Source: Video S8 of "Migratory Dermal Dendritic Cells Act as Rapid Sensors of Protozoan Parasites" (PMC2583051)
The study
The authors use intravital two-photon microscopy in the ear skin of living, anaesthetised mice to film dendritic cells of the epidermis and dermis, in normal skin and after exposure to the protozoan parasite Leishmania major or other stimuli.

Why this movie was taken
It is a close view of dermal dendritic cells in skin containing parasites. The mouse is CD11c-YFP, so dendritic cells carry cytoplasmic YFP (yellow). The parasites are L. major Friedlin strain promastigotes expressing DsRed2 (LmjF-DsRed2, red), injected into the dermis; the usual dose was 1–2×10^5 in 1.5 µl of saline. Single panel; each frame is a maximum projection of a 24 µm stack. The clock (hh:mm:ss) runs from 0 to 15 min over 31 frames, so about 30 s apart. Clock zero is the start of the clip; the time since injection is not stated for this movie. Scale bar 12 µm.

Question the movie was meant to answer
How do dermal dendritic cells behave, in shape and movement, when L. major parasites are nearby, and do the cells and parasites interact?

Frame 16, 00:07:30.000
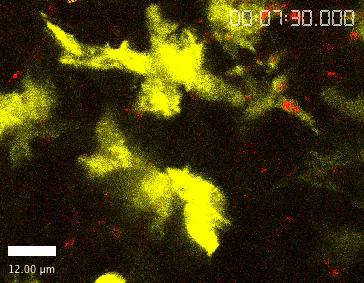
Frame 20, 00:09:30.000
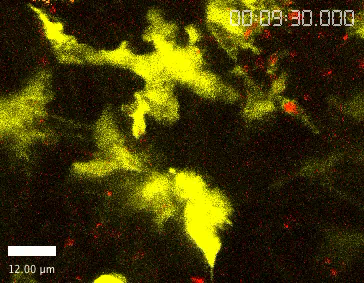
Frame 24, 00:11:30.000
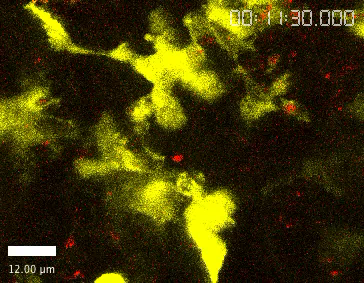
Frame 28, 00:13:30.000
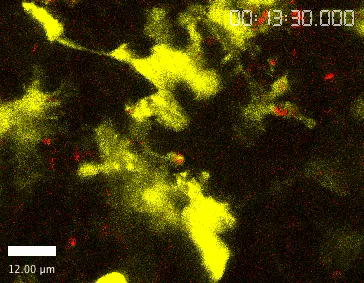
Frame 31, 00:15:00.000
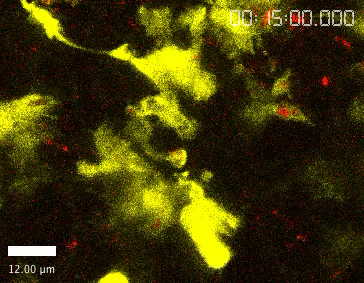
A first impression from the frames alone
A bending process follows a receding parasite, stops 2 µm short, then reaches it. Seen: a DsRed2 particle appears at the lobe margin at 07:30 and moves away in steps. A finger grows from that margin, turns sharply and thins, and its tip stays at or just behind the particle until 11:00. A gap opens at 11:30-12:00, then the tip overlaps the particle by 13:30. The turn toward the particle and the renewed reach are hard to explain by straight random protrusion. Inference: the cell may sense the parasite or a local cue, it may be pushing the particle, or both may follow the same collagen gap. Identity of the particle between 08:00 and 10:30 is assumed.

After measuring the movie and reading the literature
Skin immune cell arm retraces a parasite's path
In one filmed event, a dendritic cell in mouse skin grows a bent arm along the route a Leishmania parasite has just taken, drops slightly behind, then overlaps it; the source paper already shows this same event as pursuit and capture.

Limits first: this is one event in one cell, seen in projection without depth. The tests that would establish cause (z-stacks, collagen signal in the same field, killed or immobile parasites) cannot be run on this file.

Dermal dendritic cells near Leishmania put out arms that can take up parasites. The first reader saw an arm chase a red parasite round a bend, lose it, then reach it. The sequence is there. The parasite leaves the lobe's margin at 07:30, moves down, jumps right and settles by 11:00; it is drawn out while moving and compact when still. The finger follows. With the same measure applied to both colours, red came first at all 8 scorable places in 10 of 12 settings, with one tie in the other two; yellow never came first. The finger's midline lies a median 0.45 µm from the parasite's route, against 1.7 µm for straight growth. Turning the route by 5 degrees fits slightly better, its mirror image worse.

The gap is the weak part. It is about 1.0-1.5 µm, not 2, and changes with threshold; the shaft is so dim then that it may have thinned or left focus. Overlap returns at 12:30-13:00, and yellow then covers the parasite.

The one other movie with labelled parasites, Video S9, shows a finger whose tip reaches within about 1-2 µm of each red position one frame later, along a nearly straight path. Bead movies show no chase, but the beads hardly move. Parasite-free skin has curved arms too, so a shared route through tissue remains a live rival. Pushing is unlikely because the parasite jumps ahead.

The source paper owns the finding. This video's legend says a pseudopod extends 'to pursue and capture a moving' promastigote, and Figure 6A follows this same parasite through six panels. The authors report that uptake survives pertussis toxin and that contact may be the trigger. Supplementary Figures S3 and S4 are static sections that do not show the event. The nearest other work opened has macrophage pseudopods growing toward Salmonella over hours. Only the lag, route match and gap are additions, and they are measurements of a reported behaviour.

At 05:00-07:00 red lies within a ring in the lobe, then appears outside at 07:30. Escape and recapture is possible, but the ring's red cannot be measured beneath yellow, and a second parasite beside the exit fades at the same moment and could be the one that moved.

Overall: a genuine instance of the paper's headline behaviour, mechanism untested.

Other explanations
(1) Both follow one tissue gap or collagen track, parasite ahead (about 23%). FOR: shared bend; red-first order is equally expected; S3 curved processes. AGAINST: a knob forms at the particle itself. Not excluded.
(2) The tip pushes the particle (about 5%). FOR: near-zero edge gap f16-f19. AGAINST: jumps of 5.7 and 3.2 µm open a lead, and the later advance f26-f28 does not move it on.
(3) Different depths, or two particles joined in tracking (about 7%). FOR: projection; dim red f20-21; second particle near (127,110). AGAINST: close path match.
(4) Drift or splicing: excluded.

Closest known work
PMC2583051 (source; opened in passages plus figures): the same event and reading. Left as new: only measurements (one-frame lag, 0.45 µm path match, brief small gap), no new behaviour.
PMC12402336 (opened in passages): macrophage pseudopods extend toward Salmonella channels within 30 degrees; differs in cell, microbe and hours-long time scale.
PMC8301104 (review, opened in passages): filopodia and coiling pseudopods capture motile Borrelia; the pseudopod follows the microbe's shape rather than its past route.
PMC8417749 and PMC3280984: search openings only.

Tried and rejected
Geodesic tip tracking: leaked or lost the thin shaft in f21-f25 (a check crashed). Asymmetric arrival test: replaced by the symmetric one. Edge distances without a connection rule: the f21 value of 0 at threshold 60 was near a dim neighbouring structure; connected value is 0.25. Ring-to-outside red transfer: inconclusive. Literature searches found no closer track-following report.

